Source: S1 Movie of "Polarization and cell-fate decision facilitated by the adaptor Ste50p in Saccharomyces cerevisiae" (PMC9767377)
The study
Yeast cells exposed to mating pheromone (α-factor) can grow a polarized mating projection, called a shmoo. Ste50p is an adaptor protein in the pheromone signalling pathway. The authors follow its location and level in single living cells by time-lapse microscopy.

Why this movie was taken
It is one of several single-cell movies used to follow Ste50p in relation to cell shape during pheromone treatment. The strain is described as ste50Δ bar1Δ, carrying wild-type Ste50-GFP on a low-copy plasmid under its natural promoter. Left panel: GFP fluorescence in greyscale (brighter means more Ste50-GFP). Right panel: the same field in DIC, showing cell outline. The main cell is already elongated in the first frame; part of another cell is at lower right. The paper states imaging every 10 min for 8-12 h; 11 frames are shown here, with no printed clock or scale bar, so the exact times, and the α-factor dose for this movie, are unsure.

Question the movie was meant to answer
Where is Ste50-GFP in the cell over time, and how does its distribution relate to any change in cell shape?

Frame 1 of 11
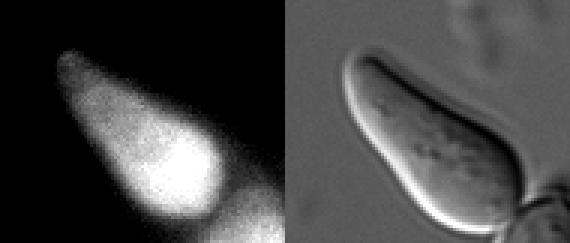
The main cell has already polarized: its body tapers into one blunt projection, the pear shape of a shmoo, and no bud is visible. In haploid MATa yeast, α-factor binds the receptor Ste2, and the freed Gβγ recruits the scaffold Ste5 and Cdc42-linked machinery to the membrane. There Ste20 activates the kinase Ste11, which signals through Ste7 to Fus3 and Kss1, driving mating genes and G1 arrest, while Cdc42 directs actin and secretion to one tip. Ste50p binds Ste11 and, through its RA domain, Cdc42, helping bring Ste11 to its activator. Without Bar1 the cell cannot degrade α-factor normally, and without chromosomal STE50 its only Ste50p is the tagged copy, whose level can vary with plasmid number.

Ste50-GFP fills much of the cell but is strongest in the broad rear, opposite the projection, and fades toward the tip, with no cortical cap there. The thicker rear contributes more out-of-focus light and is saturated, so the true gradient is unsure. Still, the rather sharp step to dimmer signal mid-cell suggests a real rear pool, or an organelle such as the vacuole excluding Ste50p ahead of it. The neighbour is dimmer. The test is whether this distribution changes as shape does.

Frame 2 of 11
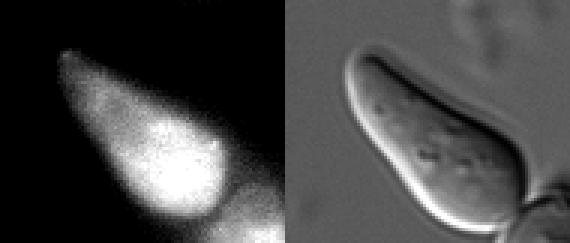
The shmoo has gained a small, bright Ste50p spot just inside the rear edge, where the upper flank curves into the rounded back of the cell. It is the strongest local rise of this interval, and it sits against the cortex although the cell thins there, so a membrane-associated patch is a real possibility. Cdc42 patches mark sites of polarized growth, and Ste50p can bind Cdc42 through its RA domain; in another cell of this study, a Ste50-GFP patch appears at the rim where a projection then emerges. One frame cannot show whether this spot does the same. The cell has hardly changed shape: the old projection is static and there is no bud.

Deeper inside, the bright rear pool reaches farther forward while the front half stays about as dim as before. That is probably local, from organelles shifting and opening space for cytosol, and the rearranged granules in DIC fit. A freely diffusing protein should even out across a yeast cell in seconds, so the front-rear difference probably reflects thickness, exclusion by organelles such as a vacuole (a rounded dim patch lies ahead of the pool), or binding. The old tip still has no clear Ste50p cap.

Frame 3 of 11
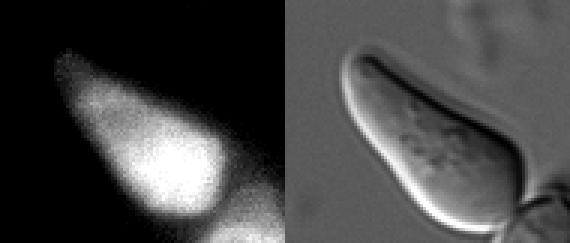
The shmoo is changing shape at its rear rather than at its tip. The part of the rear next to the upper flank, where the Ste50p spot sat, has pushed outward by about 2% of the cell's length, so the rounded back is turning into a blunt shoulder. The old tip has only shifted along with the rest of the cell and has not grown. Local bulging at one place suggests secretion of new membrane and wall there, probably along actin cables, but the step is small and needs confirming.

The bright spot has faded to a slight brightening at that shoulder, so the patch, if it is one, varies from frame to frame. A glaring, saturated rear pool lies just behind it and could hide a weaker patch.

The extreme old tip has become dimmer, with a fairly abrupt step to brighter cytoplasm behind it; thinness, focus or an organelle filling the tip could each cause this. Behind it a rounded dim patch remains, probably a vacuole excluding Ste50p. The rear pool has lost its forward arm and grades more smoothly into the middle, while the DIC granules have regrouped mid-cell. That favours shifting organelles over steady Ste50p accumulation.

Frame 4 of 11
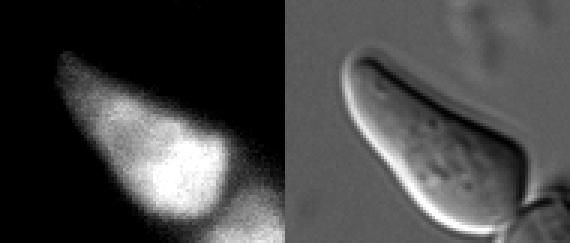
The shmoo keeps pushing out the rear shoulder: it has moved outward by roughly another 2% of cell length, the back of the cell is now visibly angular, and the upper flank ahead of it has begun to turn concave. The old projection has not advanced. Drift would move the whole outline, so this is local growth at a second site, probably the start of a new projection. The cell has apparently moved its polarity machinery away from the first tip.

Bright Ste50p cytoplasm fills the shoulder right up to its edge. The pool behind it is still partly saturated, so a separate cortical patch cannot be told from bulk signal here.

Elsewhere Ste50p is being redistributed. The dim patch ahead of the rear pool is broader and reaches farther back, giving the pool a sharper, indented front edge, while brighter cytoplasm lies ahead of it along one flank. That looks like a rounded compartment displacing cytosol, probably the vacuole; a nucleus low in Ste50-GFP is another candidate. The granules seen in DIC have spread rearward, which also fits. Behind the old tip the abrupt step has softened into a gradual fade, and the tip remains dim without a Ste50p cap.

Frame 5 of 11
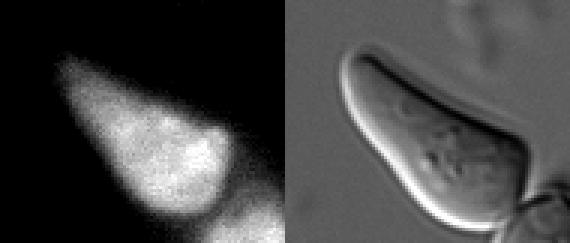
The shmoo's new shoulder has become a corner, having advanced again by nearly 2% of cell length, and the upper flank is now clearly concave between the two growth sites. The old tip is static, so growth is confined to the second site. Ste50p fills the corner to its edge, where a faint brightening is just separable from the signal behind it; this alone would be weak evidence for a cortical patch.

Meanwhile Ste50p becomes more even along the body. The broad rear pool has broken up: most of the rear has dimmed while the middle has brightened and the rounded dim patch has largely filled in. Because these regions changed in opposite directions, bleaching or display scaling alone cannot explain it, though a focal shift could contribute. Organelle movement probably explains much of this: if the excluding compartment left mid-cell, cytosol carrying Ste50p would flow in, and a compartment now at the rear would dim that end. The granules seen in DIC have gathered mid-cell, which fits.

A compact bright patch remains in the cytoplasm inside the corner, perhaps cytosol between organelles, or the nucleus if Ste50p enters it. The old tip still shows no cap.

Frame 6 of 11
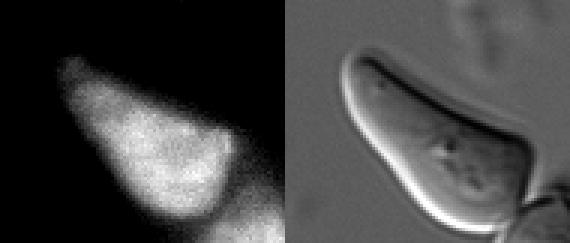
The shmoo now carries a Ste50p patch at its second growth site. Signal has brightened in a small strip right at the edge of the rear corner, separated by slightly dimmer cytoplasm from everything deeper. The corner is thin, so thickness alone would make it fade outward; local enrichment at the cortex is likely. The corner has also advanced by about 2% of cell length in this interval, and the old projection has not. Ste50p is therefore at the growing site while it grows, which fits recruitment through active Cdc42, though no Cdc42 marker is present to show it. The earlier spot at this same rear edge may have marked the site before the corner was obvious.

The interior keeps moving as well. The compact patch in the cytoplasm inside the corner has faded, and a smaller, weaker bright area lies deeper in the rear, with a shallow dim zone between it and the upper flank. An organelle moving into that flank and displacing cytosol would explain the exchange; the granules seen in DIC have shifted rearward too.

The old tip is dimmer again, with a step to brighter cytoplasm behind it, from organelles in the thin tip or from focus. Ste50p forms no cap there.

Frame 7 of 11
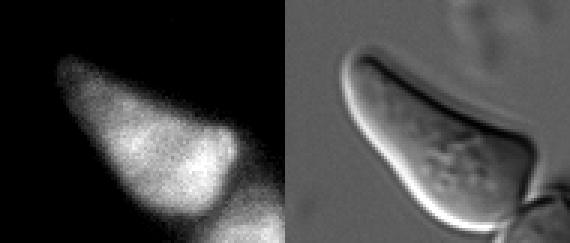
The shmoo keeps its Ste50p patch at the growing corner while the corner moves out slightly farther, by about 1% of cell length. A bright strip again lies just inside the corner's rear edge, with a dimmer gap behind it, so the patch has now persisted across two frames at the one place where the outline is changing. That supports Ste50p associating with the new projection site rather than a chance bright spot.

Behind it, the cytoplasm has changed too. The weak rear area has become a broad, bright pool, while the mid-cell and the flank beside it have dimmed, and a smaller bright patch remains ahead, so a dim band separates two Ste50p-rich regions. These opposite changes point mainly to redistribution rather than new synthesis, though focus could contribute. The granules in DIC have become a more speckled mid-cell cluster, roughly overlying the dim band. Crowded organelles there, perhaps vacuole lobes or lipid droplets, would displace cytosol and leave more of it at the rear; organelles being repositioned toward the new growth site is another possibility.

The step behind the old tip has softened again. That tip stays dim and static, without a cap.

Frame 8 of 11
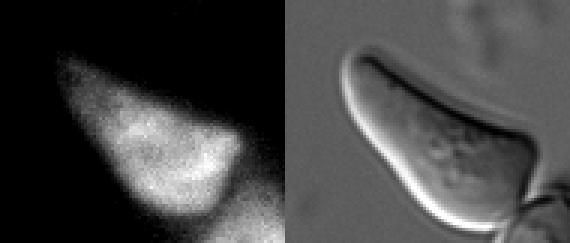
The shmoo's corner edges outward again, by about 1% of cell length, but its Ste50p patch is no longer distinct: signal now rises smoothly from the corner into the cell without a separate edge peak. The patch has weakened, left the focal plane or merged with the bright cytoplasm behind it. Polarity patches are often dynamic, so a loss between two frames does not mean the site was abandoned, and the corner remains.

The rear pool has shrunk from a broad mass to a narrow, curved band that leads toward the corner. The cytoplasm behind the band, toward the lower rear, has dimmed, and the flank ahead of it has brightened where the dim band lay. A small rounded dim patch now sits mid-cell, with a Ste50p-rich strip along its front. Curved bright strips beside rounded dimmer areas are what cytosol squeezed between organelles would produce, probably vacuole lobes. The granules seen in DIC have also regrouped, slightly forward and toward the upper flank. The neighbour dimmed too, so focus or illumination may account for part of the loss.

The step behind the old tip has returned; that tip is dimmer, static and still without a Ste50p cap.

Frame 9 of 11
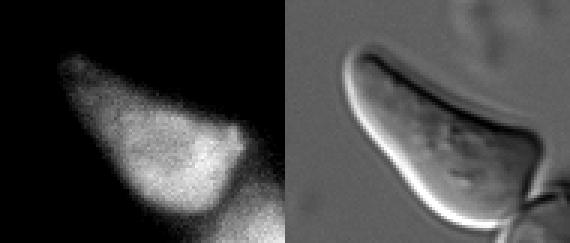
The shmoo's second projection is now unmistakable: the rear corner is pointed, with the upper flank concave on one side and the rear face straightening on the other, while the old tip stays put. The corner gained little more than 1% of cell length in this interval but stands about 12% of the cell's starting length beyond the original rounded rear. The whole cell has shifted slightly, but drift cannot reshape one corner.

A Ste50p patch is distinct again at this site, as a bright strip along the corner's outer edge with a dimmer zone just behind it. Its return at the same moving place points to repeated assembly of Ste50p at the new growth site, or to a patch that drifts in and out of focus.

Inside, Ste50p has regrouped around a larger, rounded dim zone mid-cell. The bright strip ahead of that zone has faded, while the narrow rear band has widened into a crescent along the rear and one flank. The neighbour has brightened slightly, so focus or illumination may add to the rear gain, but neither easily explains the front strip's loss. An enlarging or shifting vacuole, or fused lobes, could displace cytosol this way; a nucleus low in Ste50p would look similar. The old tip lacks a cap.

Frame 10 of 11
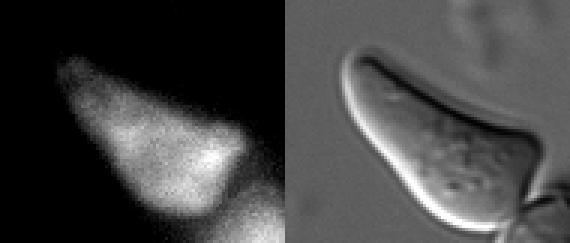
The shmoo's new corner keeps advancing slowly, by about 1% of cell length beyond the cell's own shift, while its Ste50p edge patch has become indistinct again. Signal now falls smoothly from a compact bright patch inside the corner out to its edge. That inner patch lies too deep to be cortical, so it is probably cytosol funnelled between organelles behind the growth site. Growth without a visible patch in one frame could mean that Ste50p comes and goes there, or that the patch is out of focus.

Cytoplasm rich in Ste50p moves forward as well: the front half has brightened and a patch has formed ahead of mid-cell beside the lower flank, while the rear crescent has broken up, leaving a weaker patch farther along the rear. Loss along parts of the rear alongside gain in front again suggests redistribution, though focus could contribute. The rounded dim zone is less distinct, and the granules seen in DIC have become a more scattered group from mid-cell to rear. A vacuole changing shape or dividing into lobes could let cytosol back in this way, but no membrane is resolved.

The old tip is static and dim, without a Ste50p cap.

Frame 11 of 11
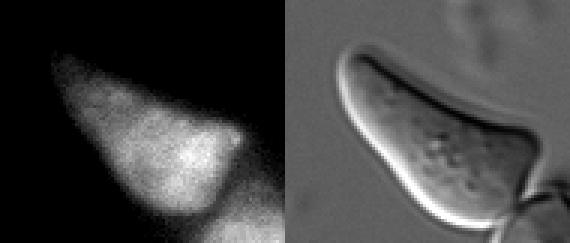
The shmoo again shows a compact Ste50p patch at its second projection: a small bright spot just inside the corner's edge, set apart from the cytoplasm by a clear dimmer gap. It lies at the same growing site as the earlier patches, so although each is brief, the recurrence makes local recruitment likely. The corner itself has slowed, gaining half a percent of cell length or less, and is now about 14% of the cell's starting length beyond the original rear.

Deeper in, the compact bright patch behind the corner has become a broader pool closer to mid-cell, with dimmer cytoplasm along the lower rear. The patch ahead of mid-cell has faded and much of the old projection has dimmed, so the forward shift in frame 10 did not last. The granules seen in DIC have gathered just ahead of the pool, so organelles there probably displace cytosol, though focus could contribute.

The old tip has shifted with the whole cell and has not grown. Across these frames most Ste50p stays cytoplasmic, the old tip never gains a cap, and small Ste50p patches recur at the rear corner as it grows into a second projection. The first projection formed before the movie began, so Ste50p's place during its emergence is unknown.

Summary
In yeast, pheromone activates the Ste11-Ste7-Fus3/Kss1 cascade while Cdc42 directs secretion to one cortical site. Ste50p links Ste11 to Cdc42 and its kinase. If the frames are consecutive at 10 min, the movie spans about 100 min.

At 0 min (frame 1) the cell had one old projection and a rounded rear. From about 20 min (frame 3) the rear bulged next to the upper flank; by 30 min (frame 4) it was angular, and by 80 min (frame 9) it was a pointed corner with a concave flank. With drift removed, the old tip did not advance, while the corner moved out by about 14% of the cell's starting length, faster in the first half but still creeping out at the end. This is most likely a second projection.

Ste50-GFP first filled the rear to saturation. It later became dimmer and more even, with repeated internal rearrangement probably caused by organelles, and with small recurring patches at the new corner.

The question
Ste50p is mostly cytoplasmic throughout, and the static old tip never shows a cap. At the rear edge, a spot appears in frame 2, before the corner is obvious, at the place that then grows out. A distinct edge patch returns at the moving corner in frames 6, 7, 9 and 11, is marginal in frame 5 and is not distinct in frames 8 and 10. The corner is thin, so thickness alone should make it dim, and no other part of the rim shows repeated spots at one place; local enrichment is therefore likely. Ste50p thus appears to associate with the new growth site, possibly from its start, rather than with the old one. Saturation of the early frames, one focal plane and wide frame spacing leave the exact order unsure, and cause is not tested here.

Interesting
First, the shmoo starts its second projection on the far side of the body, roughly 120-130° from the first. In other work, wild-type cells kept in α-factor for 4 h make a second projection (PMC8824340), so the polarity machinery has probably moved. I am confident of the shape change, less so of its cause. Bem1 or Spa2 imaged with Ste50p, plus longer recording, would test it.

Second, the main cell's body loses at least a quarter of its Ste50-GFP brightness from frame 1 to frame 11 (early clipping hides some), while the visible part of the neighbour loses only about 7%. Uniform bleaching would dim both alike, and the cell's visible area grew by only about 5%, so dilution is too small to explain it alone. Ste50p turnover or a focal change remain. Confidence is moderate. Unsaturated z-stacks, a control fluorophore and a cycloheximide chase or proteasome inhibition would separate these.

Third, the corner patch comes and goes between frames, as a dynamic polarity patch would, though focus could do the same. Confidence is low. Imaging every minute with a Cdc42-GTP reporter, and a Ste50p RA-domain mutant, would show whether Cdc42 recruits it.

